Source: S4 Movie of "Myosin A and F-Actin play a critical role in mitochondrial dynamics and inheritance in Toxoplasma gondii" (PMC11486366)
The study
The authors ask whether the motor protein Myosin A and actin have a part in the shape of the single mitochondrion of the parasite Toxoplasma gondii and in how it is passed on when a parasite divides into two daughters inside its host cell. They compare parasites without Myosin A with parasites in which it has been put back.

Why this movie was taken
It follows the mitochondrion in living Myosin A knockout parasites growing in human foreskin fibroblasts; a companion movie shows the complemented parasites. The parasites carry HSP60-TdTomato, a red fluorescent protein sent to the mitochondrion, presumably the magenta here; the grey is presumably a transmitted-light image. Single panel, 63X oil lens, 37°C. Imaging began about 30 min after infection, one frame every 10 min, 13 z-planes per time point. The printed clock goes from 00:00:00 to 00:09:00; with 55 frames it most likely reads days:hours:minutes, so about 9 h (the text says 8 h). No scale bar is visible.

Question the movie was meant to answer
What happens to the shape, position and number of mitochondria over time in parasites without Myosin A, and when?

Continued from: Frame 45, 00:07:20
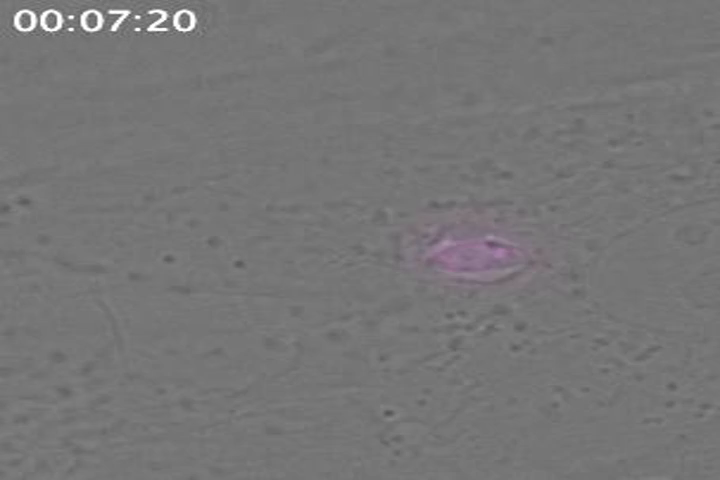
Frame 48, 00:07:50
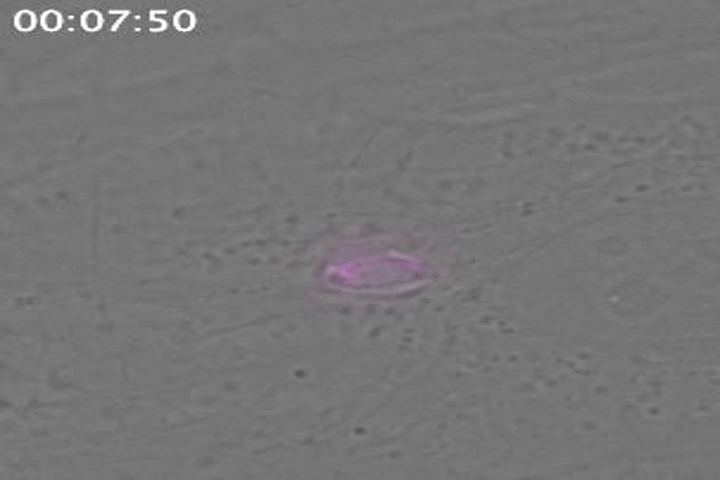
The parasite's mitochondrion now looks more like an open lasso than at any earlier point. Over the first 20 minutes HSP60-TdTomato gathers toward both ends, strongest in the end away from the host nucleus. It then traces both sides of the body around a dim interior, still brightest at that end. The parasite's refractile edge overlaps part of this outline, so closure remains unproven. Brightness has again swapped ends, which fits a roll better than lasting matrix transfer. At about 8 hours after infection many tachyzoites in other work are in or near their first division, yet no daughters are resolved here, and the open interior gives no support to the branching I raised.

The host carries nucleus and vacuole together by most of a parasite length. The gap between them widens by about a quarter length over 20 minutes, then stops growing. The thread farther out barely shifts, so host movement is likelier than stage drift, with the vacuole only loosely held near the nucleus.

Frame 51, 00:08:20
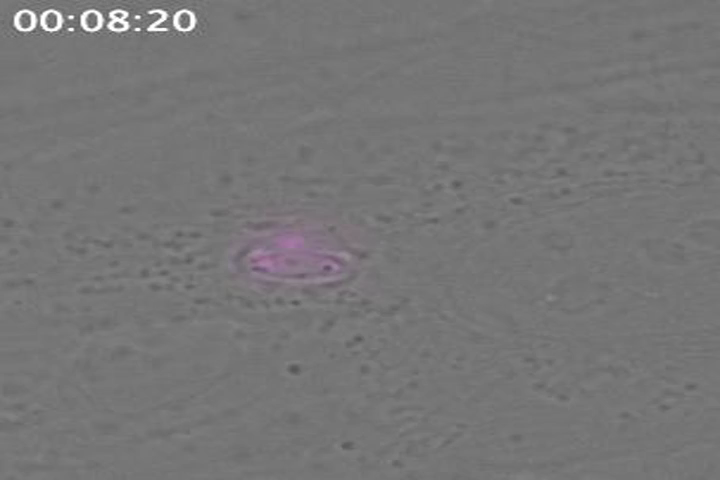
The parasite's HSP60-TdTomato signal now reaches beyond the refractile outline of its body, a new arrangement in this movie. After 10 minutes a lobe bulges out beside the half away from the host nucleus. By 20 minutes there are two foci, one inside that end and one outside the outline, apparently joined by a thin strand. At the end the outer focus lies alongside mid-body, while signal remains inside, and a faint second contour begins to arch around the outer focus from the end away from the nucleus.

The mitochondrion may be branching, or a second parasite may be forming or lying alongside at another depth. That would fit a first division at this age, so my dismissal of branching was too quick, and the new contour leans toward a second body. In other work the mitochondrion branches as daughters begin to form and is cut only at the very end of division (PMC8406264), so a joined pair of foci fits either stage. Mitochondrial material left outside the parasite is a further possibility. A roll, with the two signals focused at different depths, could mimic branching, and no separate daughters are resolved.

The vacuole keeps roughly its distance from the nucleus at first, then moves away in the last 10 minutes by about a quarter of a parasite length, again suggesting loose host anchorage.

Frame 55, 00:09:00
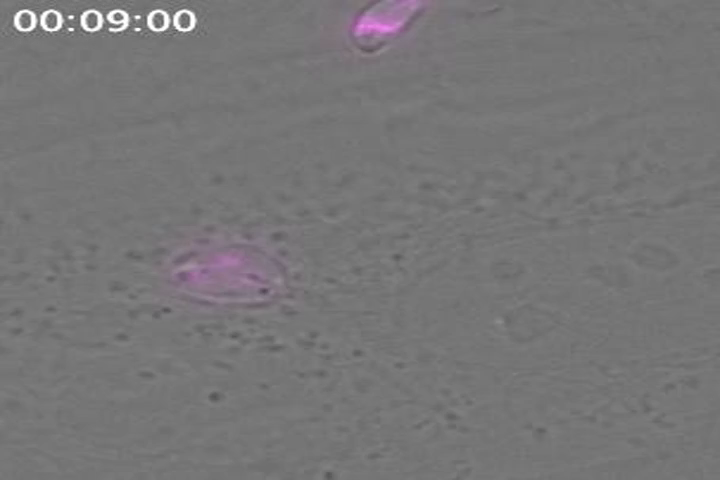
A second contoured body now appears beside the parasite in the same compartment. After 10 minutes an outer arc is clear while the slender body still keeps its own complete outline, and the second HSP60-TdTomato signal lies between the two. Over the next 20 minutes the arc joins the ends of the slender body, an internal line slants between the two parts, and a strand links the outer focus toward the nucleus-facing end. At the end, three areas of signal share one broad oval and the internal line is no longer clear.

Two parasites side by side in one vacuole, probably from a first division, explain two outlines with mitochondrial signal in each better than a branching mitochondrion in a single parasite, or than stray material outside it, which I raised last time. A vacuole membrane pulled away from one parasite could also give an outer arc. Small dark spots near both ends and the opposite edge keep roughly their places, so a simple roll explains this less well. Total HSP60-TdTomato signal is about 40% above its low near 04:40–05:00, which fits growth of the organelle, though focus can contribute. Signal still bridges the two parts, so completed mitochondrial separation is not shown and the final number stays open.

Host nucleus, vacuole and granules move largely together, with a slightly wider gap: mostly shared host or stage movement.

Another strongly refractile, HSP60-TdTomato-bright parasite enters in the last 10 minutes, probably extracellular like earlier visitors.

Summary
Inside a host fibroblast, *Toxoplasma* normally holds its single mitochondrion as a lasso around the cell periphery. At division the mitochondrion branches and enters two daughters built inside the mother, separating only at the very end (PMC8406264). In this Myosin A knockout parasite, HSP60-TdTomato shows an extended organelle from the start: two end masses joined by a thin strand. Brightness swapped between ends and the strand faded and returned (00:00:40, 00:03:10, 00:04:00), so rolling or focus explains those changes better than breakage. More open outlines appeared at 00:05:10 and 00:07:50, suggesting a lasso.

The host repeatedly moved the parasite, presumably in its vacuole, toward its nucleus and away again. One clear retreat came near 00:03:30 and an approach by 00:04:00; another run by 00:05:10 brought it close to the nuclear edge. Later, much of the motion was shared with surrounding cytoplasm.

From about 00:08:00 signal extended beside the slender body. At 00:08:30 a second contour enclosed that signal while the slender body kept its own outline, and by 00:09:00 three signal areas lay within one broad oval. Two adjacent parasites, probably from a first division, now fit best. Other parasites, probably extracellular, drifted through with compact mitochondria.

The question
Partly. The mitochondrion stayed extended and probably peripheral for about eight hours, with no lasting collapse (00:00:00, 00:04:00, 00:05:10, 00:07:50), though a closed lasso was never proven. Its end masses stayed near the parasite's two ends while the whole cell moved around the host. One mitochondrion is the simplest count until about 00:08:00. From 00:08:00 to 00:09:00 its distribution changed and a second body outline appeared, but signal still bridged the two parts, so the final number is unknown. A single parasite cannot show whether losing Myosin A altered shape, inheritance or timing. The companion movies of complemented parasites follow vacuoles already crowded with parasites, so they are not matched to this stage.

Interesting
1. The vacuole moved in short, reversible runs, sometimes sliding past host granules (00:03:30–00:04:00, 00:04:50–00:05:10). Host microtubule motors of opposite direction may compete for it. I am moderately sure of the transport, less of the mechanism. Label host microtubules and the vacuole membrane, then inhibit dynein or depolymerise microtubules.

2. The visiting parasites had compact mitochondria while the tracked one's was extended (00:01:30, 00:04:00). Opening the organelle inside a host may therefore not need Myosin A. My confidence is low: about a third of freshly released normal parasites keep their lasso (PMC5311943), so this one may never have closed it, and the visitors' extracellular state and viability are unproven. Stain surface antigen without permeabilisation, add a viability dye, and film single parasites through invasion.

3. The tracked parasite's total HSP60-TdTomato signal fell by about 60% up to 00:04:40, stayed low until about 00:06:10, then rose by roughly 40% by 00:09:00. The rounded neighbour also lost about a third between 00:03:40 and 00:04:50, so bleaching probably drives the fall. The rise cannot be bleaching; new protein in a growing organelle before or during division would explain it, though focus could contribute. I have moderate confidence in the trend and low confidence in its cause. Compare z-summed intensity with less-exposed fields, and add a daughter-scaffold marker.

